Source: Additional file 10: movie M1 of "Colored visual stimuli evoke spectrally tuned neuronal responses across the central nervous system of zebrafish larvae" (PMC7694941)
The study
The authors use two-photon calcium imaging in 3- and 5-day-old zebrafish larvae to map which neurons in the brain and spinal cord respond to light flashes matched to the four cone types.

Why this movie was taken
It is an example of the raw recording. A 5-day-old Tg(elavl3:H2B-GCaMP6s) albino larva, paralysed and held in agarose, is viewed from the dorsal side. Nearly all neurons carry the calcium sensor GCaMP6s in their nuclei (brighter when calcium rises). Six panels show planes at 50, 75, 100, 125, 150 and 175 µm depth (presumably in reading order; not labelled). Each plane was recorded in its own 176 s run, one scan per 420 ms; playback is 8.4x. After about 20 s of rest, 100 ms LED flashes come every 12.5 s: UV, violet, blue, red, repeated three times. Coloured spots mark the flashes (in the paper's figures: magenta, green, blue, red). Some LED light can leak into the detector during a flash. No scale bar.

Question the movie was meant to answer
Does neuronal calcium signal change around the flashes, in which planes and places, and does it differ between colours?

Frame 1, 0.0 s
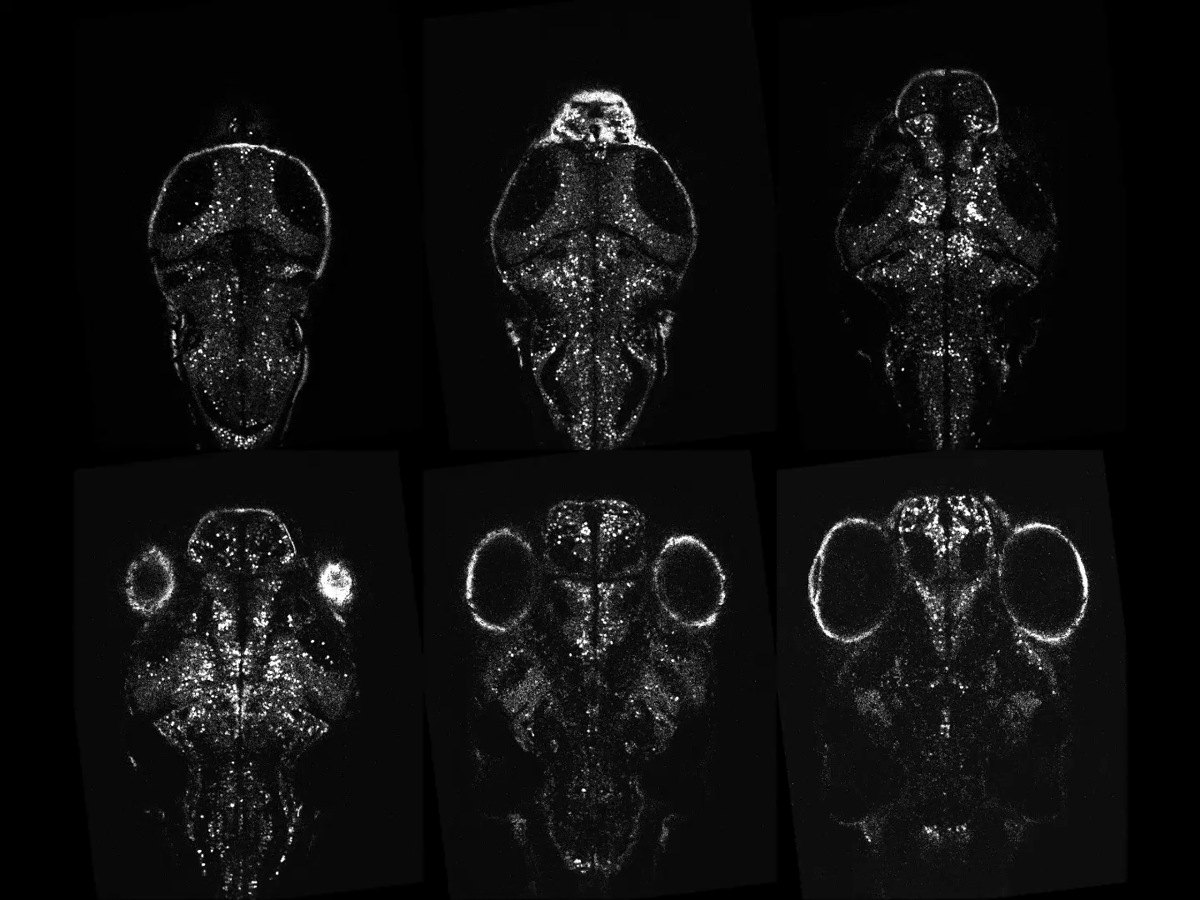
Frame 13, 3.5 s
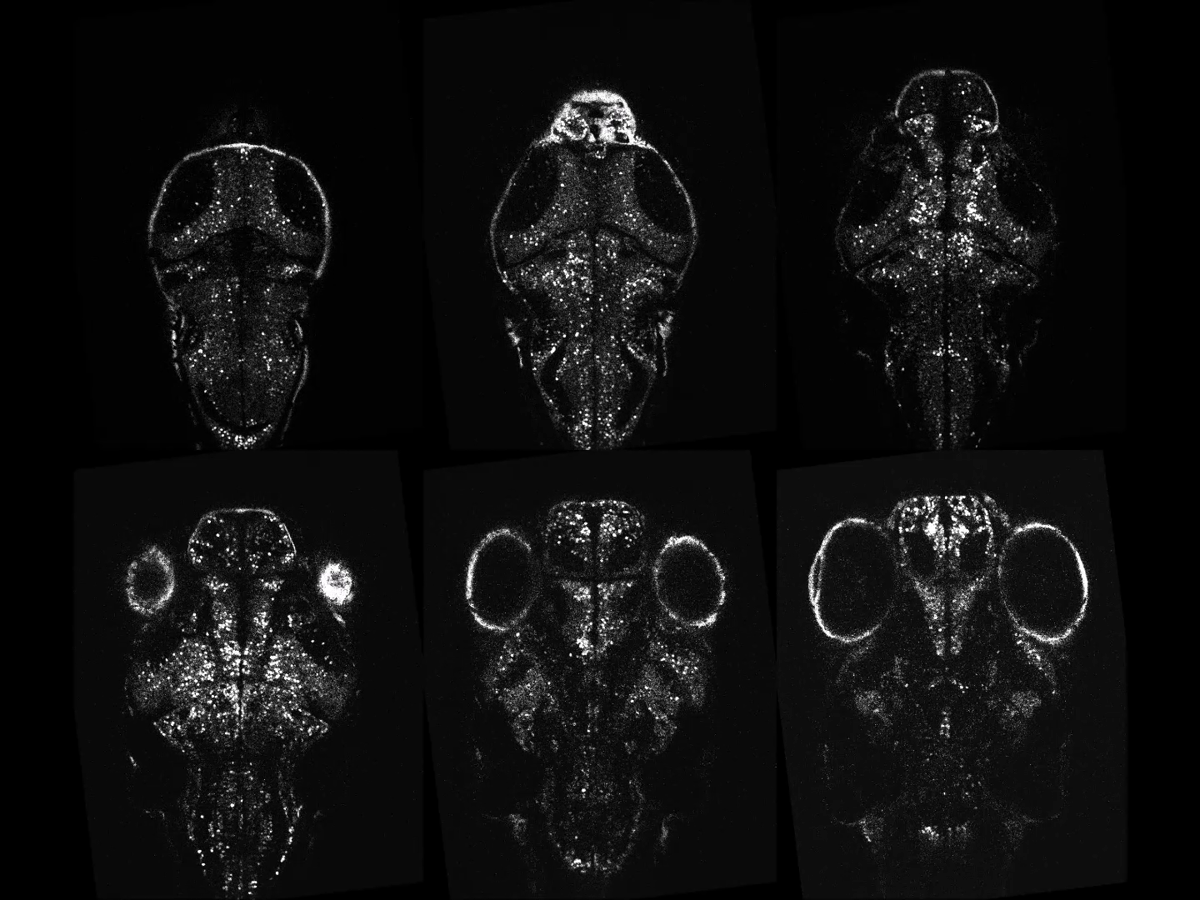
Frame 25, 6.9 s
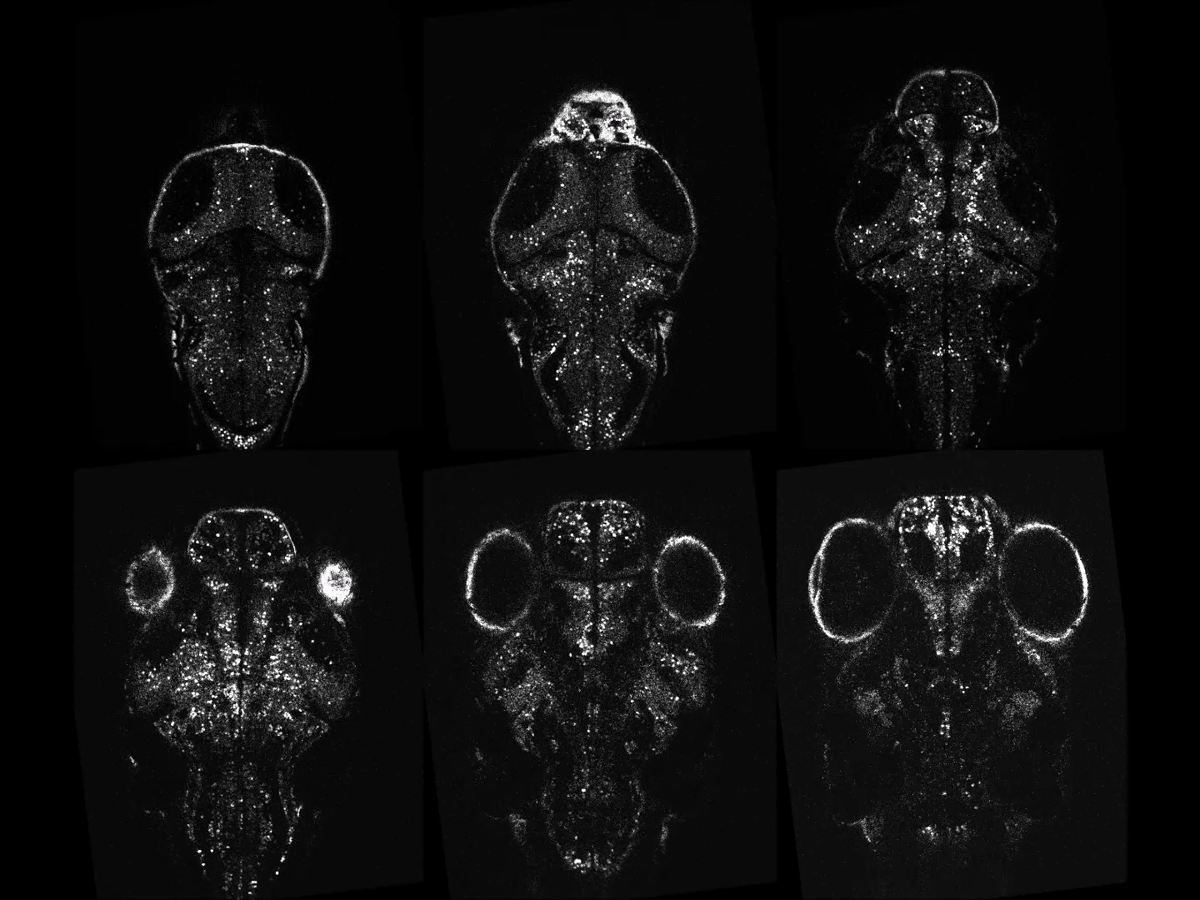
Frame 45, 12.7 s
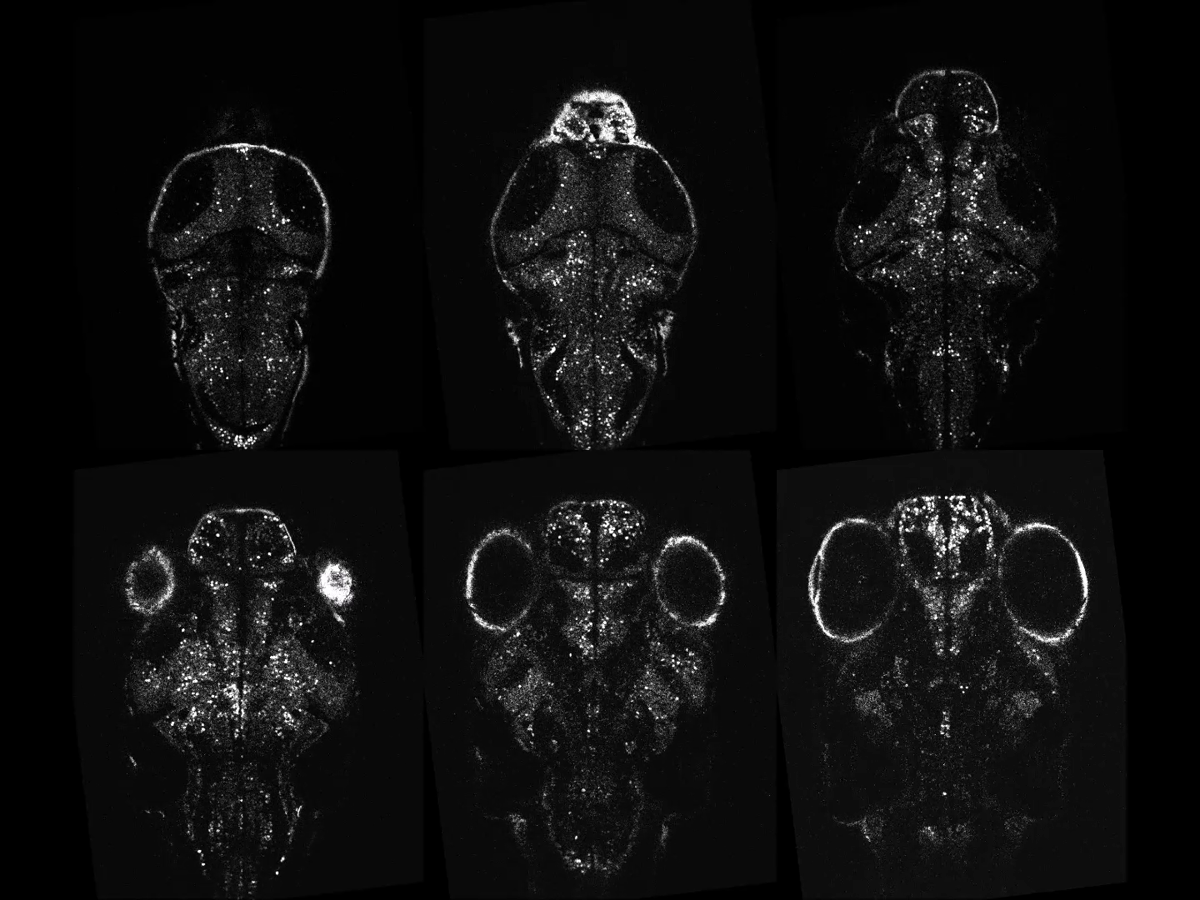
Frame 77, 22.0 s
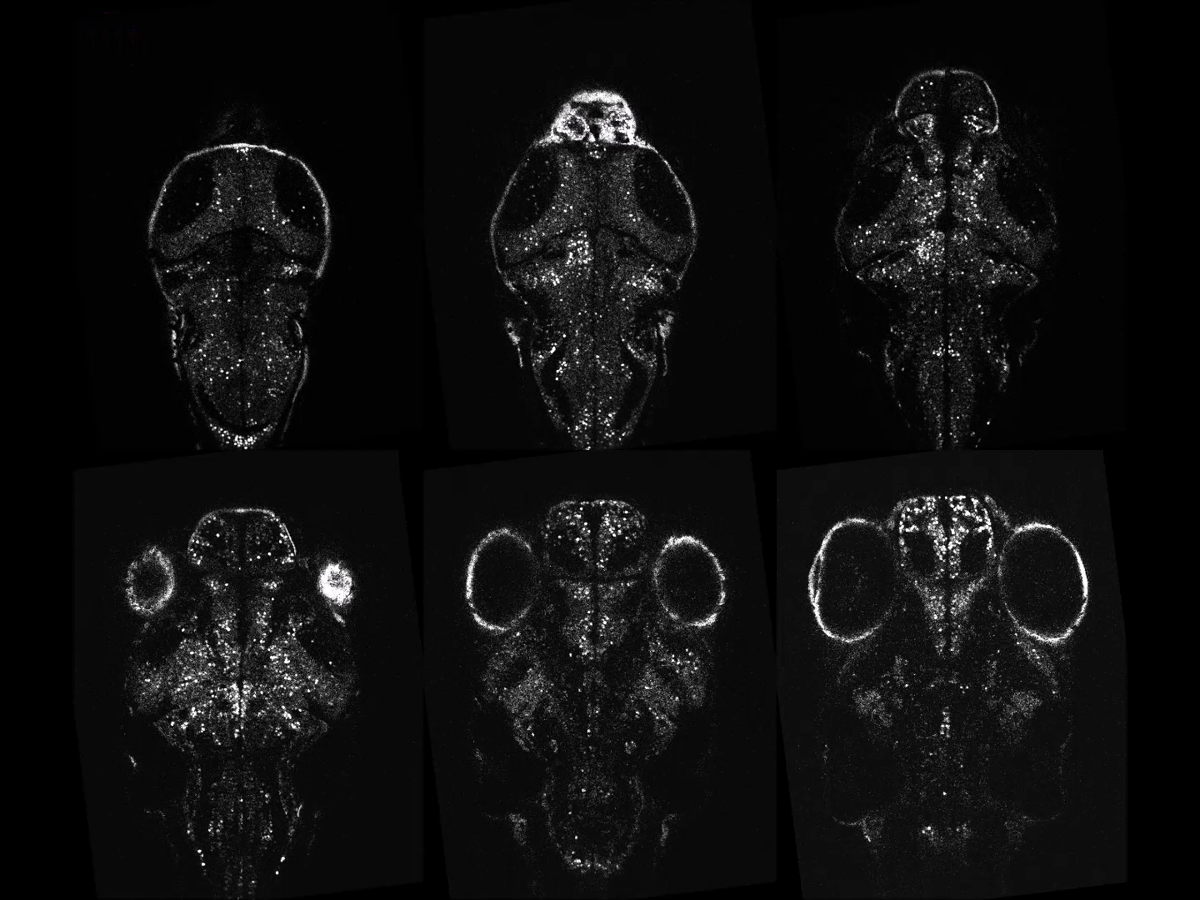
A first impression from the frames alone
The strongest one-sided anterior hindbrain bursts at 100 µm occur around the ends of the run and are missing through most of the flash train. The right group is bright at 0 s. The left group is a conspicuous dense cluster from about 20 s, peaks near 26 s and fades by about 35 s. It returns only from about 168 s, roughly 9 s after the last flash. In the sampled frames between, this plane shows more diffuse or two-sided hindbrain activity and no comparable one-sided cluster. The notes describe each burst singly but not the gap. Inference: in this run, regular flashes may break up or suppress the deep self-sustaining one-sided state, which rebounds when light stops. The 75 µm run keeps strong one-sided states during flashes, so the effect may depend on depth or be a chance difference between runs.

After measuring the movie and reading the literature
Left-right hindbrain switching continues during flashes, somewhat weaker
In one fish, two nerve-cell groups in the left and right hindbrain take turns being active; the biggest bursts fall near the start and end of the recording, but the right group also lights up, more weakly, in the middle of the flash series, so the recording does not show that flashes suppress this known rhythm.

The tests that would settle the cause (no-flash runs, repeats of this plane, both depths at once) cannot be made from this file. What can be settled is whether one-sided activity vanishes during the flashes. It does not, though it is weaker.

Just behind the tectum, in the presumed 100 µm plane, two paramedian groups of nuclei are active in turn; the left-minus-right pattern is the plane's second strongest mode, and the sides are anticorrelated (r = -0.45). The first reader described the large events correctly. At 0 s 22 of 24 right nuclei are on. A left burst peaks at 26.1 s, with 20 of 23 left nuclei on at 22-30 s, and another at 173.1 s, with 21 of 23 on. No strong left burst occurs between 40 and 165 s.

But at 57-73 s 15 of 24 right nuclei are on against 5 of 23 left, with the same direction at two other thresholds. At 88-100 s it is 18 of 24 against 10 of 23, less exclusive. Both are plain by eye and span flashes. From 110 to 165 s the pair is weak and two-sided.

The suppression-and-rebound idea is not supported. The first left burst begins to rise at 16-18 s, before the first flash at 21.4 s, and continues through early flashes. The 0 s event coincides with a general brightening at the start of most planes' runs. Only one burst follows the last flash.

Some measurements go the other way. Strong imbalance (|index| above 0.5) falls almost wholly outside 40-165 s, 2.3 of 23.8 s being inside. Phase-randomised surrogates mark the middle as weaker, p < 0.001, and p = 0.018 without the first 13 s. Circular shifts do not (p 0.07-0.10). The window was chosen after seeing the data. The 75 µm run shows no such weakening (p 0.19-0.39), but depth and run cannot be separated. Drift, repeated frames and noise do not explain the signal.

The best account is the known hindbrain oscillator (HBO/ARTR), inferred from place and antiphase activity, since neither eyes nor fictive swimming was recorded. Wolf and colleagues gave 100 ms flashes to both eyes every 10 s under two-photon imaging and found that each reinforces the side active or about to become active, entraining the rhythm at half the flash rate. That argues against flashes silencing it.

The source paper does not report this alternation. Its six figures show flash-locked cells and pooled distributions, and its methods work against slow signals. One supplement (S2) was not opened, and supplement graphs could not be displayed. What remains new is only the untested idea that flashes lower amplitude in the deeper part of the oscillator.

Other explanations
1) Flashes weaken or break up the deep one-sided state, which rebounds when light stops. For: mid-run index weaker, p = 0.018 without the start transient; left burst 9 s after the last flash. Against: right-sided states at 57-73 and 88-100 s; the first left burst peaks 4.7 s after the first flash; 75 µm run not weakened; one post-flash interval only; Wolf et al. found flashes reinforce and entrain this oscillator. About 8%. 
2) Flashes bias or phase-shift a normal oscillator without suppressing it. For: the 100 µm index changes slightly more around true flash times than around any shifted grid (0.214 vs mean 0.180). Against: weaker at 75 µm (7% of shifted grids match), sign changes at irregular lags (0.3-10.4 s), flash-by-flash ROI changes of mixed sign, post hoc. Can coexist with the main account; about 25%. 
3) Start-of-run arousal or laser-onset response causes the 0 s right event. For: most planes brighten at the start. Plausible for that event only; it cannot explain the left bursts. 
4) Display scaling, drift, bleaching or saturation. Against: a check, and opposite signs on the two sides; under 3%.

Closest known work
Nearest: PMC5608914 (Wolf 2017, passages opened): self-oscillating hindbrain population, antiphase groups in rh1-3, period about 20 s, two-photon imaging, 100 ms bilateral flashes every 10 s. Same: site, antiphase, nearly the same stimulus. Differs: flashes selectively reinforce the side active or about to be and entrain at half frequency; no passage read reports suppression or post-train rebound; here flashes are coloured, 12.5 s apart, planes recorded one at a time. PMC4841782 (Dunn 2016, passages opened): ARTR, alternating turn states, fictive turns in paralysed larvae; no flash train in the passages read. PMC10171858 (passages opened): slow ARTR alternation between metastable states, large variability between animals; unilateral light stabilises the ipsilateral state. PMC12803470 (search listing only): ARTR hidden-Markov states. Left as new: only the untested possibility of weaker states at one depth during a flash train.

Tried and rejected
Absence of one-sided states mid-run: rejected, 15 of 24 right vs 5 of 23 left nuclei on at 57-73 s, same direction at three thresholds. Gap by circular shift: p 0.07-0.10, not convincing. Phase-randomised test: goes against chance at 100 µm (p < 0.001; 0.018 without the start), post hoc; not seen at 75 µm (p 0.26-0.39). Depth effect: inseparable from run-to-run chance. Flash-locked flips: small excess at 100 µm, inconclusive. Flash-by-flash ROI changes: no consistent sign. Positive control: the same ROI method shows flash-locked responses in 100 µm tectal ROIs. Not runnable: no-flash, repeat-run and simultaneous-depth tests.

